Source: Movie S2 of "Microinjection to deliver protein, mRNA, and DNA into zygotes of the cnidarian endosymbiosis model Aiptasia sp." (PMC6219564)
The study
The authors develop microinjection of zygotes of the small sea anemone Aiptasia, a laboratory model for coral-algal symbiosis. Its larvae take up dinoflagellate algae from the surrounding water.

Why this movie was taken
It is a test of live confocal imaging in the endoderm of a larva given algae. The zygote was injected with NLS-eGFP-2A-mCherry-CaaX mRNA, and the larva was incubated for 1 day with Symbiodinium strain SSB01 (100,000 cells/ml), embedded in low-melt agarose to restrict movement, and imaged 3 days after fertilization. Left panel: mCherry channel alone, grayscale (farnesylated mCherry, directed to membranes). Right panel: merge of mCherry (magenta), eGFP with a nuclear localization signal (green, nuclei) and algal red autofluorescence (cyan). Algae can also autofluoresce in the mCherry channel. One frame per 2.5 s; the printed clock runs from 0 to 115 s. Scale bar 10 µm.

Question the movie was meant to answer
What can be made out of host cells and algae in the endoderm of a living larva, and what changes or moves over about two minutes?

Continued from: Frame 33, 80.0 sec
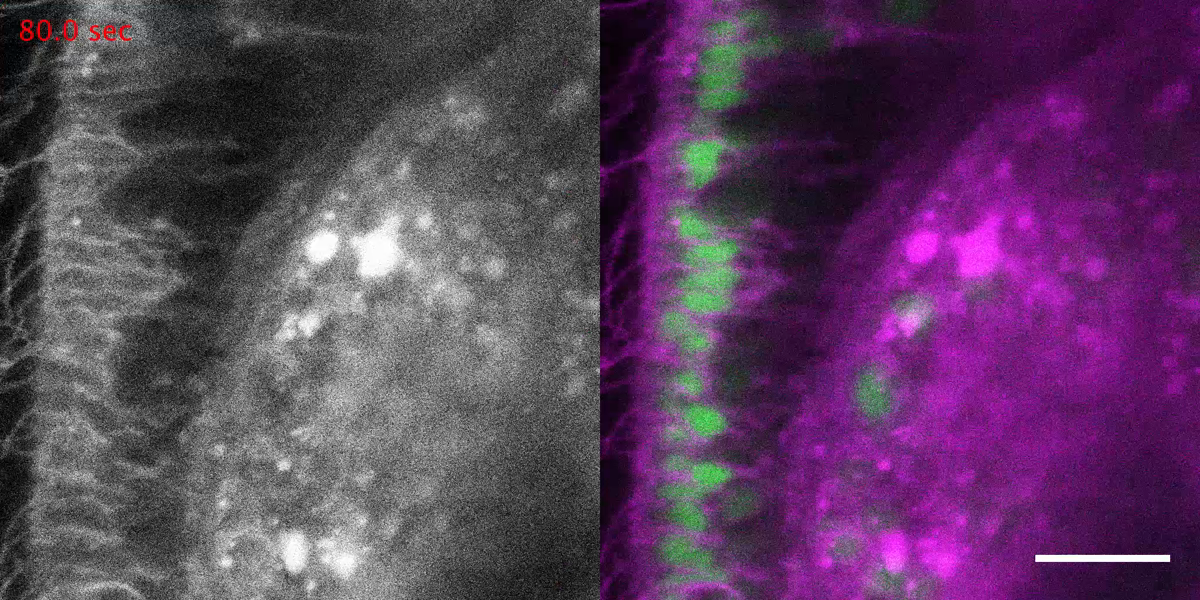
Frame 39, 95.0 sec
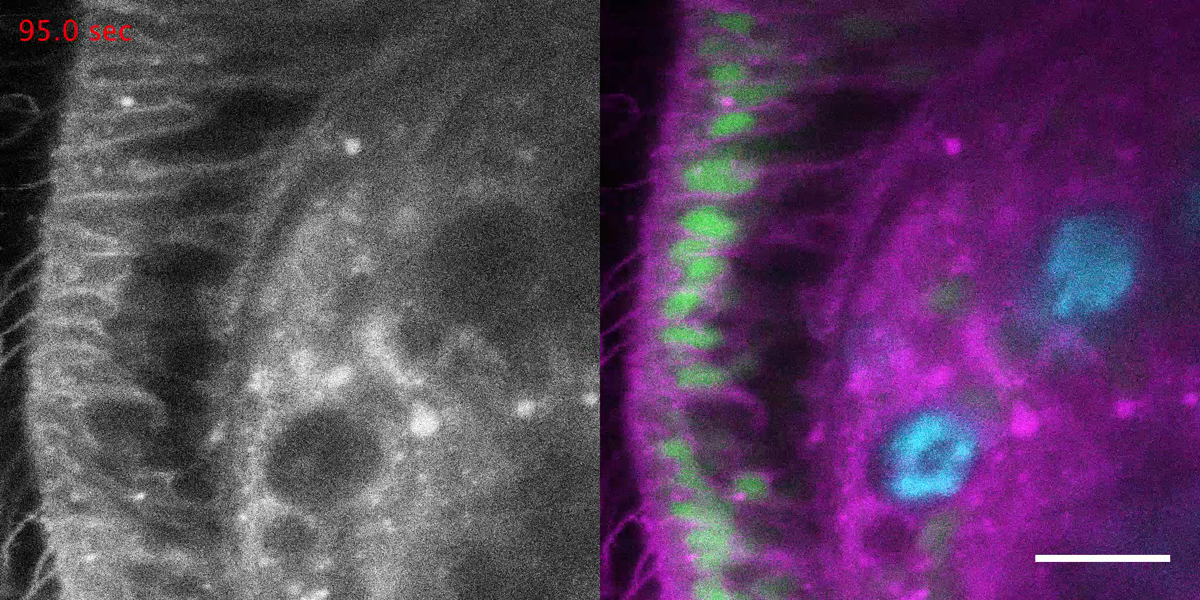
The larva finishes its fourth turn as the aspect of 72.5 s comes round again at 95 s. The five chlorophyll-bearing bodies at 85 s belong to the aspect seen at 60 s, and the haze at 90 s gives way to two algae by 95 s.

At 95 s the alga ringed by mCherry at 72.5 s has returned. Its lobed chloroplast, about 7 µm across, sits in an oval mCherry-free profile slightly wider than it, but no distinct bright rim is seen. Because this is the same alga, rim visibility probably depends on the level of the cut, and its absence elsewhere does not mean that no host membrane is present. Beside it lies a smaller dark compartment, about 4 µm, without chlorophyll or eGFP, with a similar one there at 47.5 s: perhaps a vacuole, or the edge of another symbiosome.

At 85 s a small, irregular chlorophyll body overlapped a bright mCherry-channel crescent. It could be a degrading alga, but a grazing cut, autofluorescence or motion between scans would look similar. At 92.5 s faint chlorophyll lay against bright mCherry bodies, as it did at 45 s, when a thin ring enclosed the alga. This second patch is therefore more likely a grazing cut than a remnant.

Two parallel membranes now flank a thin dark slit along the endoderm, probably the true mesoglea, and ectodermal processes extend inward to it. The ectoderm is about 15 µm deep in this aspect, continuing the increase seen on earlier turns.

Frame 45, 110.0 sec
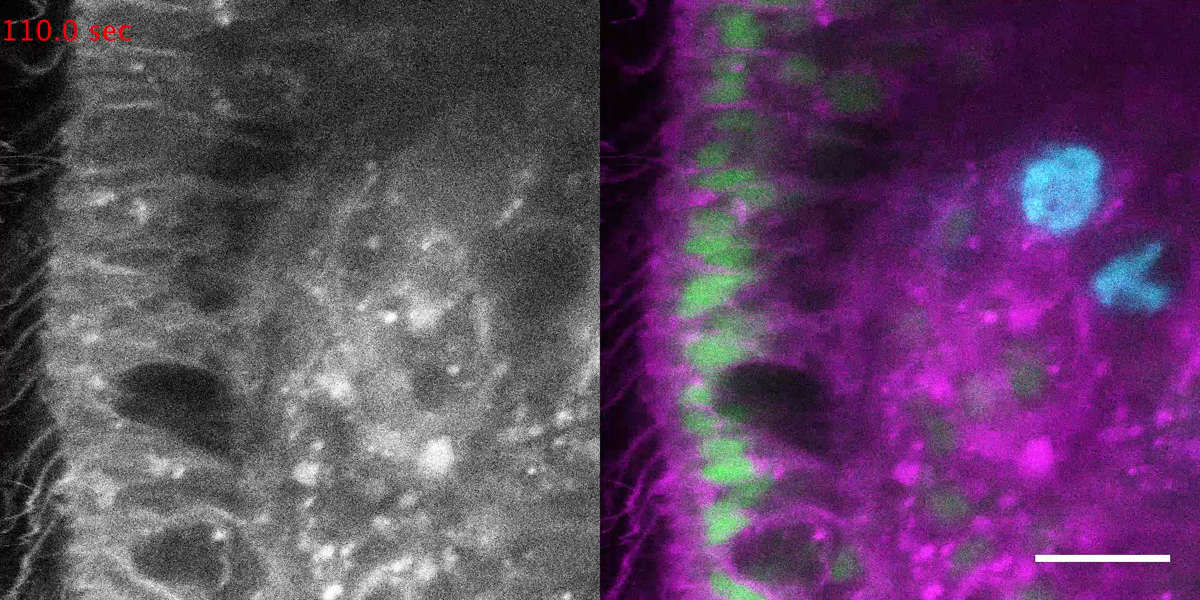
The larva is in its fifth turn, at a nearly constant rate, so its views again repeat those of 22.5 s earlier: about five chlorophyll bodies at 107.5 s match 85 s, the alga-free aspect at 102.5 s matches 80 s, and the two algae at 110 s match 87.5 s. The algae hold their arrangement between passes. Some touch, but no partition shows whether they share a vacuole or are daughters of one division. The V-shaped chlorophyll at 110 s is probably a grazing cut through a lobed chloroplast.

One caution applies to earlier rings and gaps. At 97.5 s a sharp chloroplast had no matching mCherry-poor profile, perhaps because this alga crossed the section between channel scans. Other algae in the same view do lie in matching dark profiles, so most boundaries stand, but narrow gaps are weaker evidence of vacuole space.

The small, irregular chlorophyll body of 85 s is back at 107.5 s, still with an mCherry crescent that now almost closes into a curl. A chance shift between scans would hardly repeat, so the crescent is a real structure, probably a vacuole membrane around part of an alga or around debris. Other small mCherry rings or curls nearby also fit host vacuoles with labelled limiting membranes.

Ectodermal cells hold mCherry-poor compartments up to 8 µm wide, one membrane-outlined at 110 s, again fitting secretory stores or developing stinging capsules. Some surface threads looked jagged at 105 s, as cilia would if they beat during the scan.

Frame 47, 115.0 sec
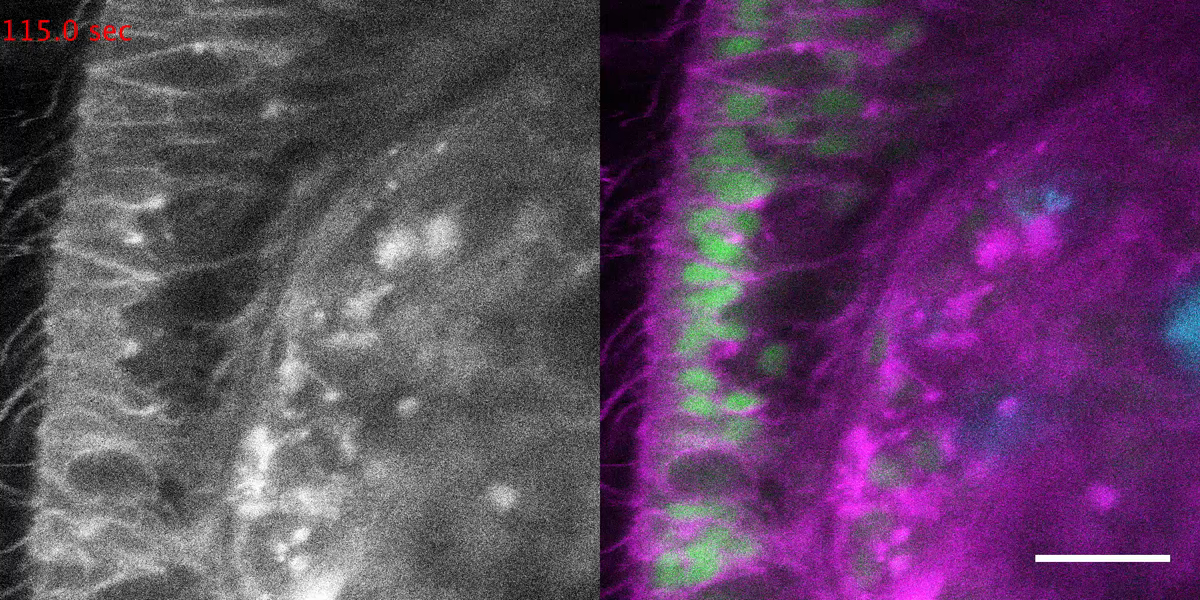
The larva is still rolling as the movie ends: 112.5 s repeats the aspect of 90 s, and 115 s repeats 92.5 s down to the bright granules and ectodermal compartments. Both algae seen at 110 s are therefore turned out of focus or out of section, leaving mostly haze.

At 112.5 s the endoderm shows an mCherry ring about 4 µm across without chlorophyll or eGFP, supporting the reading that some mCherry structures are host vacuoles with labelled limiting membranes. At 115 s two mCherry bodies of 2–3 µm lie against a small, irregular chlorophyll patch, the same association as at 92.5 s and probably at 45 s, when a thin ring enclosed the alga. A grazing cut through an intact alga beside long-lived endolysosomes therefore fits better than active digestion. Another mCherry spot overlaps chlorophyll haze yet is sharper than it, showing that vesicles at other depths can mimic algal inclusions.

Ectodermal processes cross the dark band to the thin mesoglea, and a few dim nuclei lie within the band, again supporting basal ectoderm.

Over 115 s the larva made nearly five turns of about 24 s each. Host membranes, algae and bright mCherry bodies came back in much the same arrangement on successive turns. The clear movements were this roll, a slow drift of the body and changing cilia positions. No uptake, expulsion, division or vesicle fusion was seen.

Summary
Aiptasia larvae house algae in endodermal cells, where a host membrane, the symbiosome, is known to surround each alga. Here farnesylated mCherry outlines host membranes and vesicles, nuclear eGFP marks nuclei, and chlorophyll marks algae. The ectoderm is a columnar, ciliated epithelium with stacked bright nuclei. Inside the thin mesoglea, the endoderm has dimmer nuclei and many mCherry-bright bodies, probably endolysosomes.

The larva rolled steadily, probably driven by its cilia, as Aiptasia larvae are known to do (PMC6592900). Each turn took about 24 s, nearly five turns in all, so the same aspects returned: 0, 22.5, 47.5, 72.5 and 95 s; or 32.5, 55, 80 and 102.5 s, when no alga was sharp. The group crossing at 60 s came back at 85 and 107.5 s. Algae were not being gained or lost; they were carried round in place. The body also drifted slowly. At matched aspects the ectoderm deepened from about 10 to 15 µm, mostly through a wider dark basal band crossed by fine processes, probably because the section reached a thicker level.

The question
The movie answers this largely. Host cell borders, nuclei, vesicles, cilia and algal chloroplasts can be told apart. Algae lie within the endodermal layer (0, 20, 95 s), and mCherry rings enclose some of them (12.5, 30, 37.5, 65, 72.5 s). These are good symbiosome candidates, best separated from a host border at 65 s, but close-fitting plasma membrane is not excluded. The same alga had a rim at 72.5 s and none at 95 s, so rim visibility probably depends on the cut.

The movements are the roll, slow drift and changing cilia positions. Nothing can be followed from one frame to the next, but some algae can be recognized once per turn: one at 47.5, 72.5 and 95 s, a pair at 50, 75 and 97.5 s. They kept their places for about 48 s. Faster vesicle traffic cannot be judged, and no uptake, division or expulsion was seen.

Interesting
An irregular chlorophyll body carries an mCherry crescent at both 85 and 107.5 s, so the association is real. It could be an alga being degraded, or a grazing cut through an intact one; confidence is low. Bright bodies beside another small patch (92.5, 115 s) were probably also there at 45 s, when a ring enclosed the alga, which favours a grazing cut. Lysosomal labelling, z-stacks and uninjected, alga-bearing controls would test this.

Spots of about 2 µm lie inside several algal profiles in the mCherry channel (12.5, 27.5, 47.5, 77.5 s). They are probably autofluorescent algal inclusions, but two of these algae showed no clear spot on another turn, so overlapping vesicles are possible. Uninjected controls would decide.

Endodermal nuclei are repeatedly dimmer in eGFP than ectodermal ones (0, 42.5, 115 s). The tissues might inherit, translate or retain the reporter differently, or deeper nuclei may simply look dimmer. Fixed, cleared larvae with a uniform nuclear dye, alongside mRNA quantification, would separate these.

Ectodermal cells hold mCherry-poor compartments up to 8 µm wide (15, 110, 115 s), one with a nucleus curved around it (72.5 s). They are probably gland stores or developing stinging capsules; minicollagen and mucin labelling would distinguish them.

